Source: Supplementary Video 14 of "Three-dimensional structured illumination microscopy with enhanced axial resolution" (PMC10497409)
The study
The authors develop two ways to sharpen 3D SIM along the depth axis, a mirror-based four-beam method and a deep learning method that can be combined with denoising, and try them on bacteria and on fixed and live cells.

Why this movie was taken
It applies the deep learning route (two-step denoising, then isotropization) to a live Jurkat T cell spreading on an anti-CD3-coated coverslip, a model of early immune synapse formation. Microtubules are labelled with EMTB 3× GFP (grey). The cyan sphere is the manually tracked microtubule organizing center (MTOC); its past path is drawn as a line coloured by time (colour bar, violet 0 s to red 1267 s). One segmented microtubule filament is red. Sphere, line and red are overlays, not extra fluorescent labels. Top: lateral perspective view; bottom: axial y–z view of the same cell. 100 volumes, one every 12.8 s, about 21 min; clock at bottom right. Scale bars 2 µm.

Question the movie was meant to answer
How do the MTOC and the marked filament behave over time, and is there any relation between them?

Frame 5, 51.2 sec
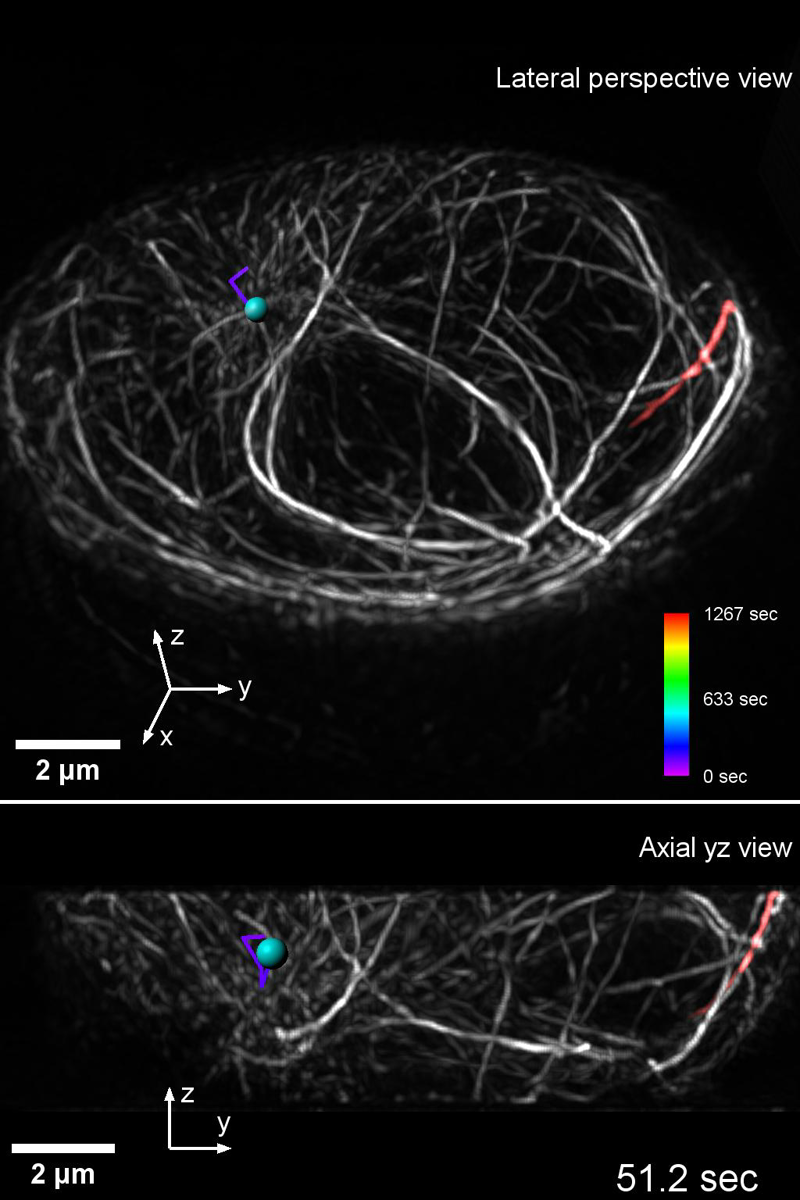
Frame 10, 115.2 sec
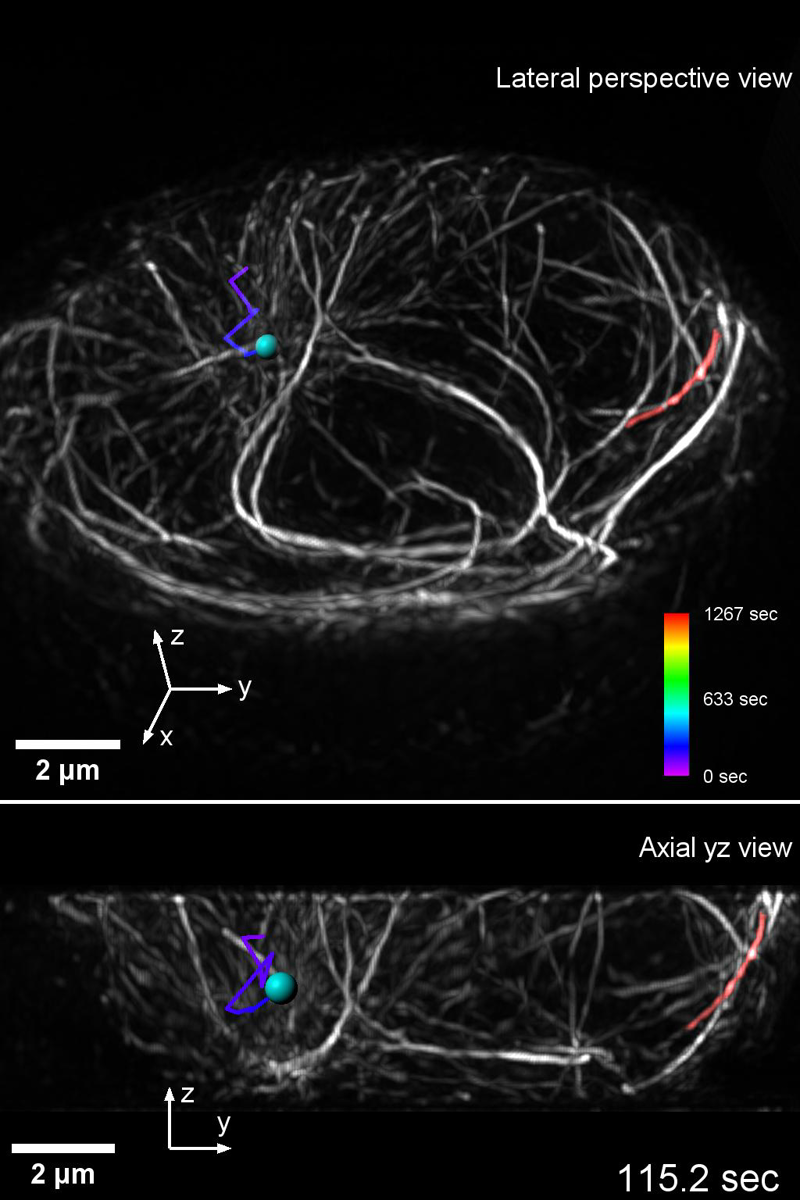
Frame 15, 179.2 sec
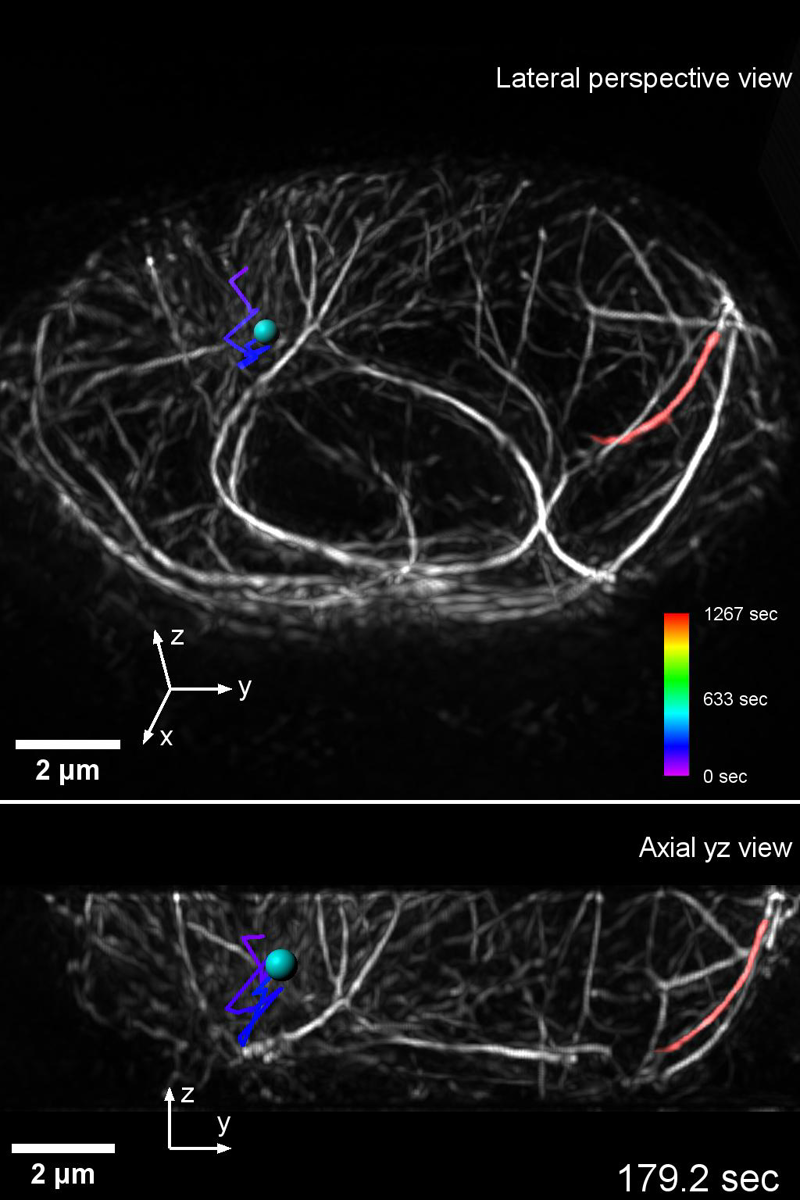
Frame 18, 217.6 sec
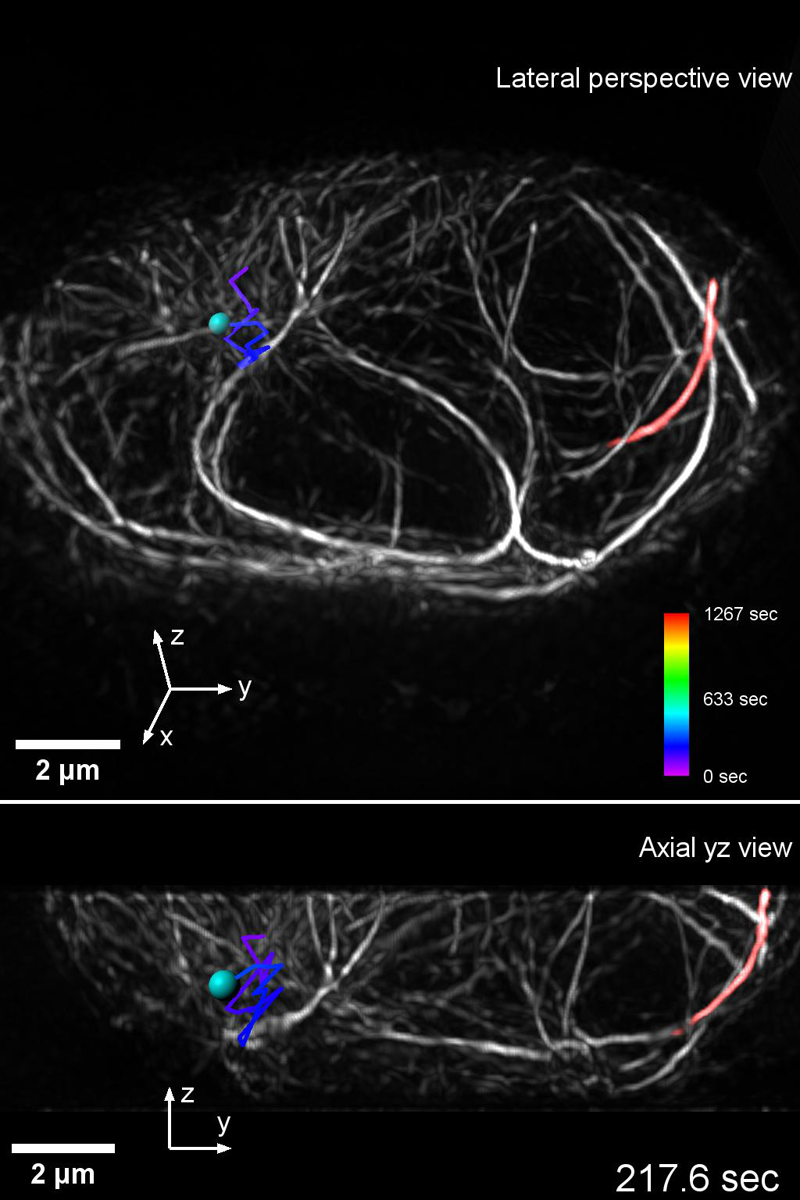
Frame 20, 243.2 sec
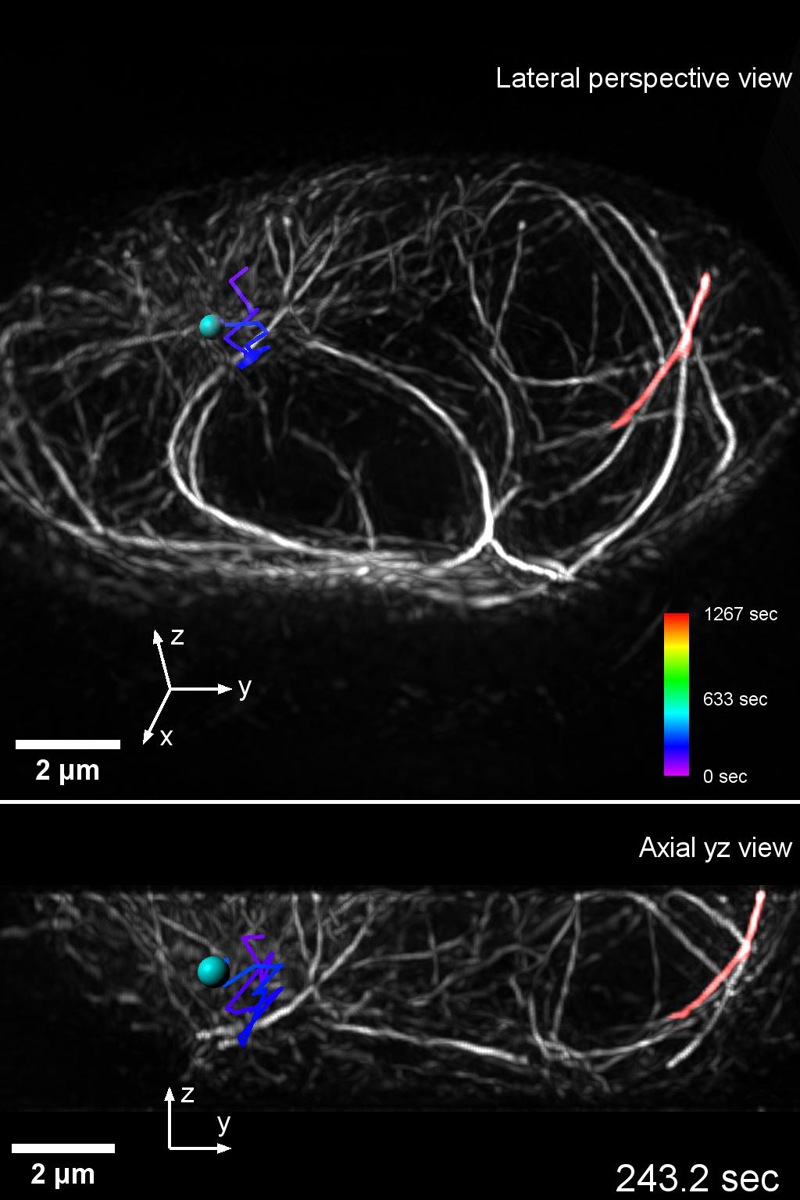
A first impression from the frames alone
MTOC excursions run along one tilted axis: down goes with outward, up goes with inward, until it nears the contact. Seen: the y–z track zigzags along similar diagonals. Drops tend to carry the MTOC away from the filament's side (51–64, 115–141, 525–538 s). Rises tend to carry it back (102–115, 141–179, 487–499, 640–666 s). The notes treat bobbing and sideways motion mostly as separate events. The pattern breaks later: around 780–870 s the MTOC stays low while moving inward, and around 1190 s it dips without moving outward. Inference: a constant tilted axis suggests one dominant outward-and-down pulling site working against a restoring element up and inward. Either the thick bundles or the nucleus could supply the restoring force. Loss of the axis near the base would mark a switch to motion guided by the contact. Exceptions and manual tracking keep this tentative.

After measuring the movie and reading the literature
Centrosome marker jumps without its microtubules
In this one cell the hand-placed dot marking the T cell's microtubule centre does zigzag along a tilted line, but in all 18 of its large early jumps the microtubules around it moved much less, so most of the zigzag is probably uncertainty in placing the dot.

When a T cell touches an activating surface, its microtubule organizing centre moves towards the contact. The first reader saw the marker for this centre zigzag along one tilted line and proposed an outward-and-down pull working against a restraint.

The zigzag is there, in one track of one cell. From 51 to about 730 s the marker's y and z steps correlate at 0.73, along an axis 52° above +y; 25 of 29 large steps obey the rule. Later the steps shrink and the correlation is lost.

The deciding tests of cause (raw volumes, blind re-placement, a centriole marker) cannot be run here. What can be tested is whether the microtubules share the jumps. The marker was placed by hand where filaments appear to converge, and a centrosome that jumps a micrometre should carry its filaments. In 18 of 18 early marker steps above 0.6 µm the surrounding network moved less than 40% as far (median 0.14 against 0.78 µm). Shifting the y–z image by the marker's step gave almost no match (0.07, against 0.70), while artificial jumps of those sizes were recovered 18 of 18 times. Removing network motion leaves the axis unchanged. In four of the 18 the lateral view could not discriminate.

Video 15 shows apparently the same cell with two other hand-tracked spots. The red one, beside the aster on a sharp filament, steps by only 0.13 × 0.10 µm with no tilt and follows the network (r = 0.89 in z). The aster there moves smoothly by eye, while the marker alternates between lying in front of filaments and being buried among them, and at 640 s lies outside the aster.

The likeliest cause, inferred at about 75%, is placement uncertainty in a diffuse aster added to a slow real descent. Several results speak against a pure placement error: step autocorrelation is only -0.15 rather than -0.5; about 0.3 of correlation with the network is real shared motion; I could not find what fixes the tilt, since the displayed line of sight is 32–45° away; and my own aster tracker failed on the real images. Flicker introduced by the image restoration cannot be separated from it.

The paper plots the zigzag in Fig. 6f but the passages read discuss only net downward and inward movement. The nearest opened study is a model of T-cell centrosome oscillation (PMC2603019), whose period is close to this movie's sampling interval, so this track could not show it. What remains is a caution: step-level force inferences should not be drawn from this MTOC track.

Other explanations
1. Dynein pull outward/down against a restoring element (reader's reading), about 7%: for – axis stable over about 12 min and lost near the contact. Against – the surrounding network fails to follow in 18/18 large jumps; no motor, nucleus or centrosome label, so no direct test.
2. Real centrosome motion relative to nearby microtubules, without that mechanism, about 8%: for – persistence of some excursions (acf -0.15) and mixed depths. Against – no filaments visibly re-converge.
3. Denoising/isotropization making the apparent convergence flicker in depth, so a careful tracker follows a false centre, about 9% as the main cause: compatible with all measurements and not separable from placement error without raw volumes. Volumes are only about 4 µm deep.
4. Whole-cell or stage shift, about 1%: for – the network does shift up to about 0.35 µm at some steps (51→64 s, 269→282 s). Against – subtracting it leaves the axis unchanged.
Late loss of the axis: a switch to contact guidance is untested; a simpler reading is less room for depth error at the bottom of the volume (inference).

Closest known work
Nearest opened: PMC2603019 (passages), a model in which cortical pulling gives sustained multi-periodic centrosome oscillations in T cells, tangential and orthogonal to the synapse together, with a tangential period near 15–20 s. Same: combined lateral and vertical excursions. Different: a model, no fixed tilted axis in the passages read; 12.8 s sampling would alias such a period. 
PMC7817182 (opened, passages): Jurkat centrosome polarization with fluctuating left/right force imbalance in simulation. Different: no tilted axis in the passages read.
PMC2586653 (opened, keyword only): centrosome positioning in Jurkat on an artificial TCR-binding surface; 'oscillat' only in references.
PMC6608937, PMC6261991: openings of abstracts only.
The biphasic capture-shrinkage paper was not found in the open set.
What is left as new: no biology; only the caution that the step-level MTOC track in this movie is not shared by its microtubules.

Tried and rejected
- Automatic aster re-tracking by line voting: accurate on synthetic asters (0.03 µm) but locked onto thick bundles in real images (about 1.4 µm from the marker, even late); gives no evidence either way.
- First sphere template match failed; replaced by disc fitting, checked visually.
- First network-flow searches (±24–30 px) were too narrow for the largest jumps; repeated at ±65 px with injection controls after one crashed run.
- Axis equals the displayed lateral line of sight: not supported; 32–45° away, lateral foreshortening only 0.74.
- Duplicate frames: none; smallest frame difference 0.053 against median 0.068.

